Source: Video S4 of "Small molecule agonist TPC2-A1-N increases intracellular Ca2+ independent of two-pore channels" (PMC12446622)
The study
TPC2-A1-N is sold as an activator of TPC2, a cation channel of endosomes and lysosomes. The authors apply it to wild-type cells and cells lacking TPC1, TPC2 or both, and measure intracellular calcium and sodium.

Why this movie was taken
It belongs to a set (Videos S1 to S4) following calcium inside the endoplasmic reticulum (ER) of living mouse embryonic fibroblasts, wild type or TPC1/2 double knockout. The cell transiently expresses ER-GCaMP6-210 (white), a sensor in the ER lumen that is brighter when calcium there is higher. Airyscan confocal, one frame per 30 s, 37 °C, medium with 2 mM calcium. The stated TPC2-A1-N protocol is: untreated 0 to 2 min, 0.2% DMSO from 2:30, 20 µM TPC2-A1-N from 5:00, 2.5 µM ionomycin (a calcium ionophore) from 10:00. Labels and a clock (min:s, 0:00 to 16:00) are printed. Scale bar 5 µm. Unsure: the genotype of this cell, and whether the test drug is TPC2-A1-N or thapsigargin (an ER calcium pump blocker); follow the printed labels.

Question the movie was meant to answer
Does the ER calcium signal change under each treatment, and if so when, where and how?

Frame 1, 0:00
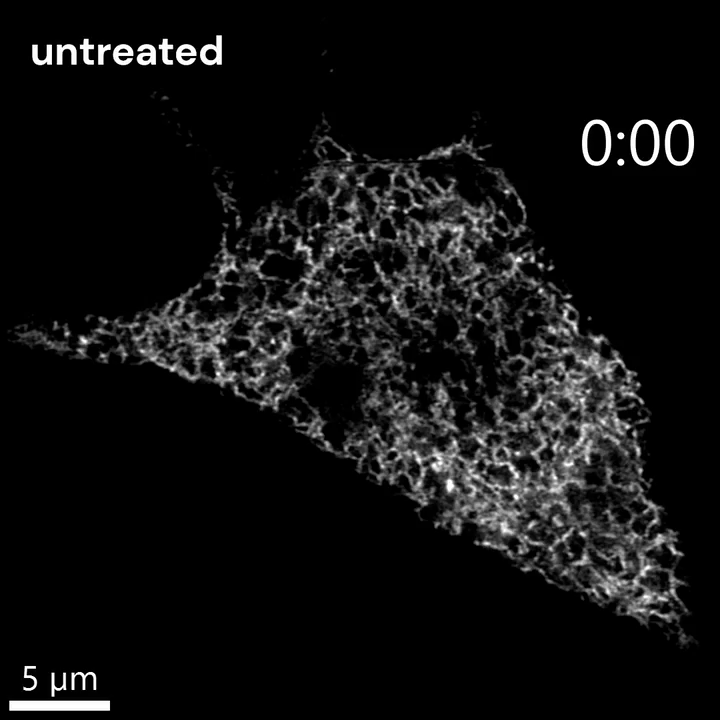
This fibroblast holds most of its releasable calcium in the endoplasmic reticulum (ER), a single membrane system of tubules and sheets. In fibroblasts generally, SERCA pumps load the lumen from the cytosol, while leak and IP3 receptors let calcium out, so the resting level is a balance of pumping and loss. ER-GCaMP6-210 sits in the lumen, with an affinity low enough (Kd about 210 µM, PMC7438849) to stay bright in a full store and dim as it drains. TPCs lie elsewhere, on endosomes and lysosomes, so the test asks whether the drug changes ER calcium, either directly or through those organelles. In a double-knockout cell, any response could not come from TPCs, but this cell's genotype is not given. DMSO controls for the solvent. Ionomycin, with 2 mM calcium outside, should show whether the sensor can still respond, by draining a loaded store or by letting outside calcium into an empty one.

At this untreated start, the ER appears intact and calcium-filled: sharp tubules join into a polygonal mesh that reaches into the tapering protrusions, without swelling or fragmentation. The signal is stronger where the mesh is denser, probably reflecting more ER and sensor rather than locally higher calcium. The dark gaps are probably cytosol and other organelles. One frame gives no absolute calcium level, so the coming minutes must set the baseline.

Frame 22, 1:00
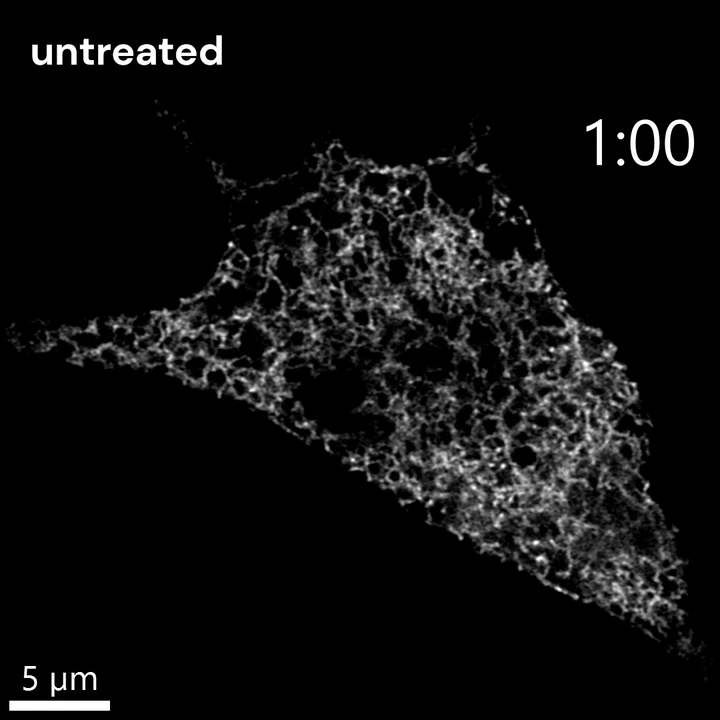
The untreated fibroblast keeps reshaping its ER: within a minute most of the mesh has been redrawn. ER-GCaMP6-210 also dims a little everywhere, with the brightest tubules about 8% and the whole cell about 11% down, before any treatment. The tubules have gathered into a tight patch beneath the upper cell edge, while the mesh near that edge and its right flank has opened into wider gaps, and a thin strand now runs between the narrow upper-left extension and the cell body. In other cells, motors pull ER tubules along microtubules, and fusion proteins such as atlastins join them into new junctions; that is probably the machinery here, though 30 s sampling is too coarse to follow single tubules.

The brighter patch is more likely crowded ER than a local calcium rise, since its tubules bunch together there. The shared dimming is probably mainly photobleaching, though slow calcium loss would look the same. This sets the practical baseline: local flicker reflects ER movement, and drug-driven store loss must dim the whole network faster than this drift.

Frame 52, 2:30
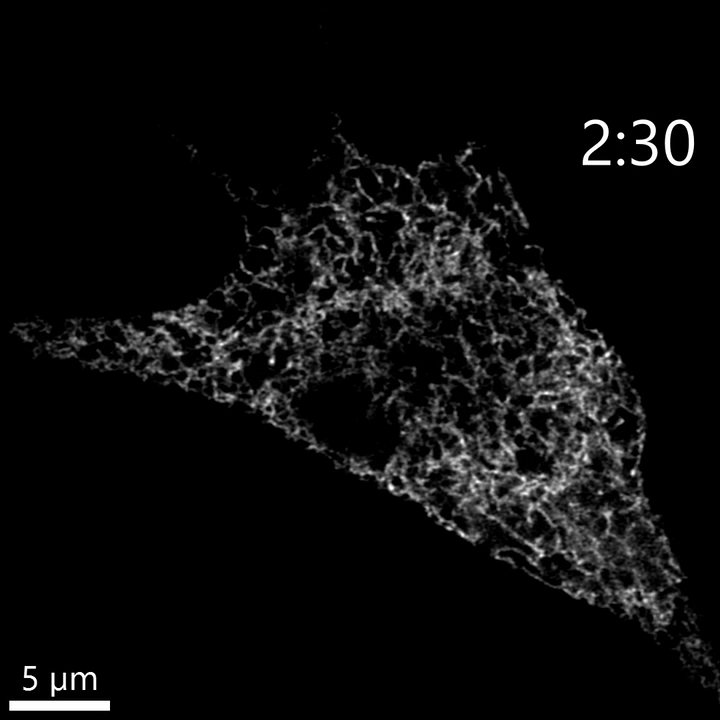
The fibroblast ends its untreated baseline with its ER still clearly labelled and remodelling, while ER-GCaMP6-210 keeps drifting down: the brightest tubules are now about 15% and the whole cell about 24% below the start. There is no step or travelling wave, and the decline is steady, so it looks more like bleaching and thinning of the in-focus mesh than a release event.

The tight patch beneath the upper edge has loosened into separate strands, and a denser band of ER now crosses the cell just above the ER-poor central area. The patch area and the rest of the network dim roughly in step, so the changing pattern still fits moving tubules rather than local calcium signals.

The thin strand toward the upper-left extension is now only faint pieces, while the mesh shows more clearly in the lower-right tip. ER was probably withdrawn from one protrusion and extended into another, although a small focus shift could contribute.

The "untreated" label has gone and no new one is printed. By the stated protocol DMSO begins here, so this frame is too early to show any solvent effect.

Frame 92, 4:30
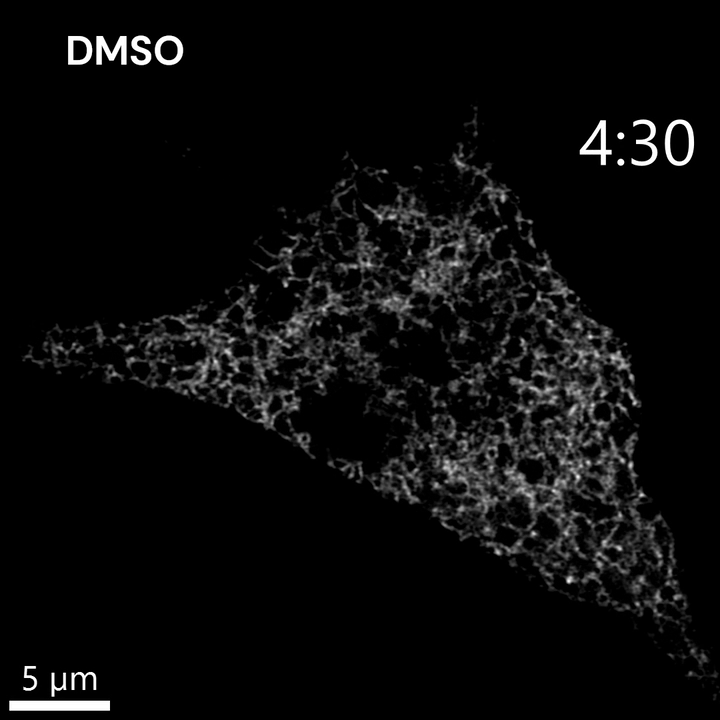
The fibroblast's ER shows no added response to two minutes of DMSO. ER-GCaMP6-210 has no abrupt drop or spreading wave, and the brightest tubules fall by about 16%, at nearly the same proportional rate as before treatment (about 9% per minute in each period). The solvent therefore does not speed the drift. The drift is not trivial, however: the brightest tubules are now about 29% and the whole cell about 42% below the start. Photobleaching, thinning of the in-focus mesh, focus drift or slow calcium loss could each explain it, and the drug must be judged against this slope.

The solvent does not stop ER remodelling or fragment the network. Tubules still form polygons, now often around wider, rounder gaps, and the crowded band above the ER-poor area has thinned. One round gap in the lower right persists while the mesh around it is redrawn, so an organelle or vacuole probably occupies it. The ER has almost disappeared from the upper-left extension, while a fine tubule now projects from the upper-right corner, consistent with continuing withdrawal and extension.

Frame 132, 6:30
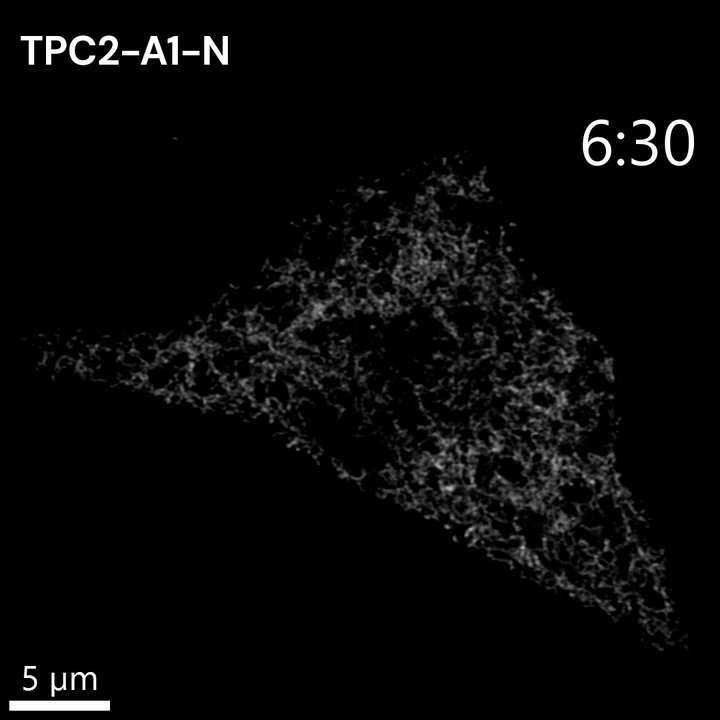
The fibroblast's ER begins to lose calcium after TPC2-A1-N is added, the label confirming that this, not thapsigargin, is the test drug. ER-GCaMP6-210 is still at its DMSO level at 5:00; the brightest tubules then lose about a third of their signal by 6:30, nearly three times the earlier rate. The fall is shared by cell body and protrusions, including tubule-dense patches, so crowding cannot explain it. With no visible wave, the loss looks like a slow, cell-wide leak or weakened SERCA refilling rather than a burst through IP3 receptors, though 30 s sampling could miss a wave. In HEK-293 cells, the same dose emptied the ER within about 4 min, which those authors attribute to TPC2 (PMC13462750). Without the genotype, this cell cannot decide between that route and one without TPCs; focus change or a pH effect on the sensor could also contribute.

The mesh looks thinner, but its strands still join into polygons, so the dimming does not come from visible fragmentation. ER also pulls back from the upper tip, right flank and lower-right protrusion, suggesting slight cell retraction, although dim thin ER also drops below detection first. The remaining signal indicates that the store is not fully emptied.

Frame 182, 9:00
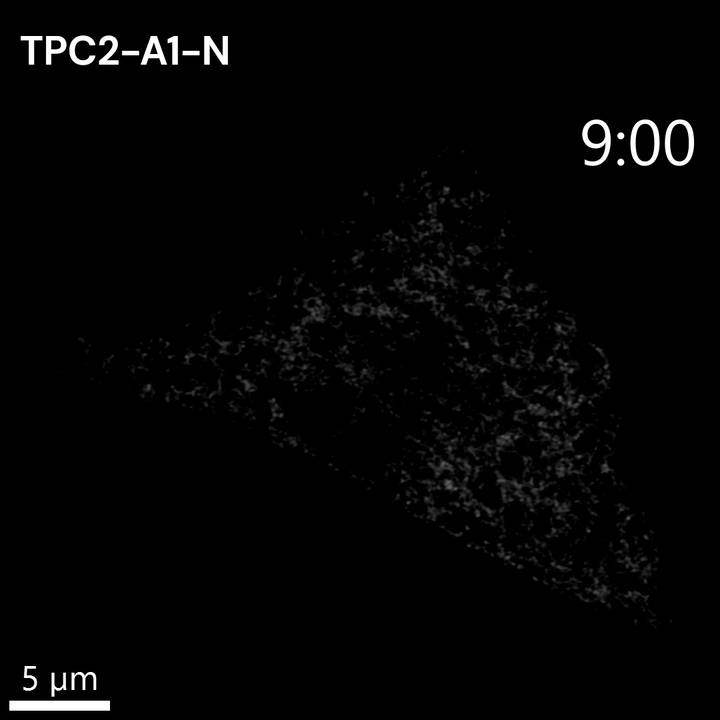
The fibroblast's ER keeps losing calcium under TPC2-A1-N and does not refill: the brightest ER-GCaMP6-210 tubules lose more than half of their 6:30 signal by 9:00, with no recovery or plateau, in the body and protrusions alike. Store depletion normally opens calcium entry at the plasma membrane, and with 2 mM calcium outside, working SERCA pumps should then reload the lumen. The continuing decline therefore suggests a persistent leak, blocked SERCA or failed calcium entry, rather than a brief IP3 receptor release. Failed entry is plausible: in other cell lines TPC2-A1-N emptied the ER yet did not evoke store-operated entry (PMC13462750). Which applies here remains inference, because neither cytosolic calcium nor genotype is shown.

The ER itself seems largely preserved. Linked tubules are recognisable through 8:00, and some short linked pieces and the round lower-right gap remain at 9:00, so the sparse pieces are probably the brightest parts of a dim network. The earlier hint of cell retraction is weaker for the same reason: thin peripheral ER drops out of view first.

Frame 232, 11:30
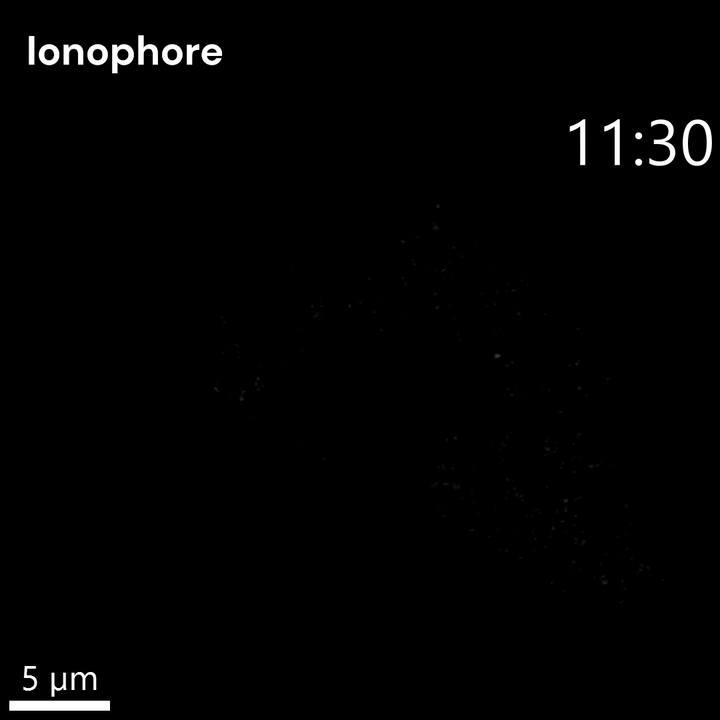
The fibroblast's ER runs down to scattered faint specks by 11:30, continuing the fall that began under TPC2-A1-N. By 10:00, before the ionophore label appears, the brightest ER-GCaMP6-210 tubules have already lost almost nine tenths of their 5:00 signal. From 10:00 to 11:30 the rest fades step by step, in body and protrusions alike, with no break in the curve at the label. The drug alone could explain this last decline. In the companion movies, two fibroblasts went fully dark under TPC2-A1-N before any ionophore.

Ionomycin has therefore produced no effect that can be told apart here. In neurons it drains a loaded ER within tens of seconds (PMC12025099), and in all three companion fibroblasts, whose stores were already dark or nearly so, it brought the ER signal back within 0.5 to 1.5 min of the label, as expected if outside calcium enters through it. This cell shows neither a sudden drop nor a rise by 11:30, so the ionophore may not yet have acted on it. Bleaching or sensor loss could add to the dimming, as no calcium-independent ER marker is shown.

The specks still fall within the former cell area, arguing against gross collapse. In neurons, ionomycin can break the ER into vesicles (PMC2668765), but these specks may simply be the brightest parts of an intact, nearly dark network.

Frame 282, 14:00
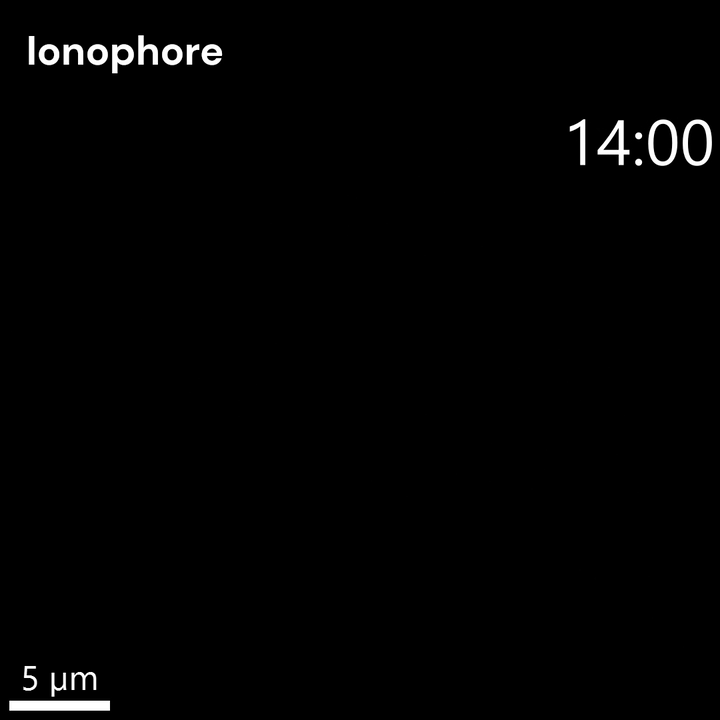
The fibroblast's ER now gives no detectable calcium signal, so its store has probably run down below the range of ER-GCaMP6-210. The last specks thin out across body and protrusions from 11:30 to 12:30, only a few remain at 13:00, and none is visible at 14:00. No region brightens again, so there is no sign of refilling, although the ionophore label has been on for four minutes.

That absence is informative. Ionomycin carries calcium across both the plasma and ER membranes, and with 2 mM outside it should let calcium into an empty lumen, as it appears to do within 1.5 min in the companion fibroblasts. Here it probably has not reached effective strength in the cell, or the ER or its sensor no longer responds. The darkness is thus more simply the end of the TPC2-A1-N decline than an ionomycin effect, since the fade runs on smoothly from the drug period.

Darkness does not show that the ER or cell has gone, because calcium-free sensor is very dim. Equally, bleaching, sensor loss, focus drift or cell death cannot be excluded.

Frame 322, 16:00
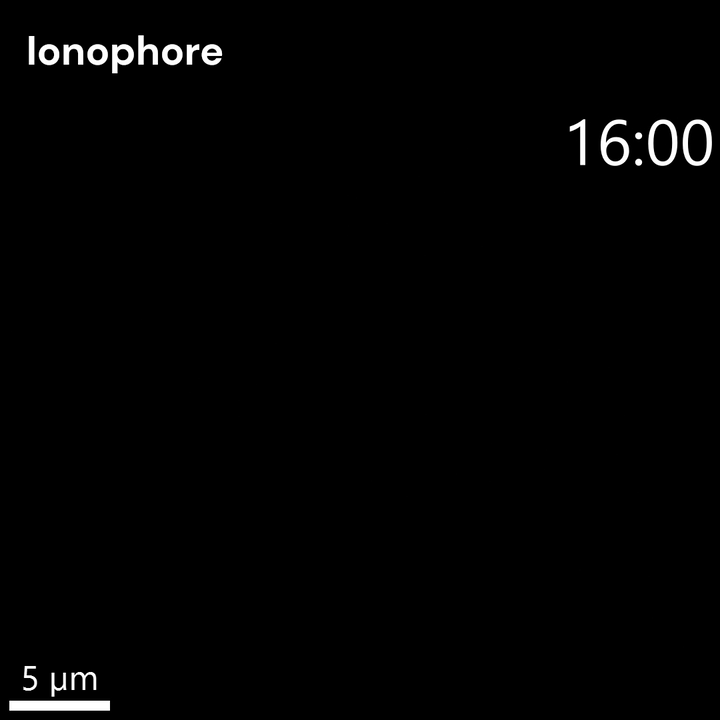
The fibroblast's ER shows no sign of recovering its calcium: ER-GCaMP6-210 stays undetectable throughout the cell from 14:00 to 16:00. Six minutes after the ionophore label, the expected inflow of outside calcium through ionomycin has still not registered in the lumen. Late or slow delivery of the ionophore, a dead or unresponsive cell, or lost sensor would all look like this. While the signal is below detection, the frames cannot show whether calcium is still falling, whether the ER is intact or whether the cell is alive.

For the question asked, this cell's brightest ER tubules lose about 30% of their signal through the untreated and DMSO periods at one steady rate, then fall nearly three times faster and cell-wide after TPC2-A1-N, and go dark with no break at the ionophore label. The faster decline after the drug is the main evidence that TPC2-A1-N lowers ER calcium. Whether it needs TPCs depends on the unstated genotype: the same decline in a double-knockout cell would point to a TPC-independent effect.

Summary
The fibroblast stores calcium in its ER, where the resting level normally reflects SERCA pumping against leak and channel release. ER-GCaMP6-210 reports the balance inside the lumen. While untreated and in DMSO, the ER forms a bright polygonal mesh that keeps rearranging, but its signal drifts down steadily: by 4:30 the brightest tubules are about 29% and the whole cell about 42% dimmer, probably mainly from bleaching and thinning of the in-focus mesh. After TPC2-A1-N, the signal holds at 5:00, then the tubules dim nearly three times faster, in body and protrusions alike, while the mesh stays linked. The fall continues without recovery, probably because calcium leaks out faster than SERCA and calcium entry can replace it. By 10:00 the tubules have lost almost nine tenths of their 5:00 signal, and the rest fades smoothly to darkness by 14:00, with no break at the ionophore label. After 16:00, the last noted time, the ER abruptly lights up across the whole cell at 16:30. Its brightest parts reach about 60% of their pre-drug level at 17:00, as branched pieces and beads, before fading to scattered dots by 18:00. The dark ER therefore still held working sensor, and the return most simply reflects outside calcium entering through ionomycin.

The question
Largely answered for calcium, not for mechanism. The untreated and DMSO periods share one slow decline, so DMSO adds nothing visible. TPC2-A1-N brings a faster, progressive, cell-wide fall within 30 s of its label, with no wave resolved at 30 s sampling (5:00 to 10:00). Ionomycin shows no separate effect until 16:30, when the ER signal returns. That return rules out complete bleaching or sensor loss as the cause of the darkness and supports real calcium loss, although partial bleaching, focus or pH effects remain possible. The late rise, 6.5 min after the label, is unexplained: slow mixing or later delivery is likely. In the three companion cells (Videos S1 to S3), the same drug label is also followed by faster dimming, and the ionophore by a rise within 0.5 to 1.5 min. If the set includes both genotypes, as stated, loss in all four cells points to an effect that does not need TPCs; the individual genotypes would have to be known to confirm it.

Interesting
1. ER withdraws from the upper-left extension (0:00 to 4:30) while appearing in the lower-right tip at 2:30. The cell may be redistributing ER as its protrusions change. Moderate confidence, since focus shift and general dimming could mimic it. Test: a plasma-membrane and microtubule marker in z-stacks, with and without nocodazole.

2. The ER-poor area near the lower-left edge looks larger at 2:30 than at 0:00, before any drug could act. The nucleus or a large organelle may be entering the focal plane, or ER sheets may be clearing. Low confidence. Test: nuclear, lysosomal and calcium-independent ER markers in three dimensions.

3. When the signal returns, the ER first shows branched pieces (16:30), then more separate beads (17:00 to 17:30), and the last signal at 18:00 lies mainly in the left and lower-right parts. Calcium overload may be breaking the ER into vesicles, as ionomycin can do in neurons (PMC2668765), with regions losing sensor or calcium at different times. Two companion cells show round beads as soon as the signal returns. Moderate confidence for beading, low for the cause. Test: an inert luminal marker with photobleaching (FRAP or FLIP) to check whether the lumen is still continuous, and ionomycin with and without outside calcium.

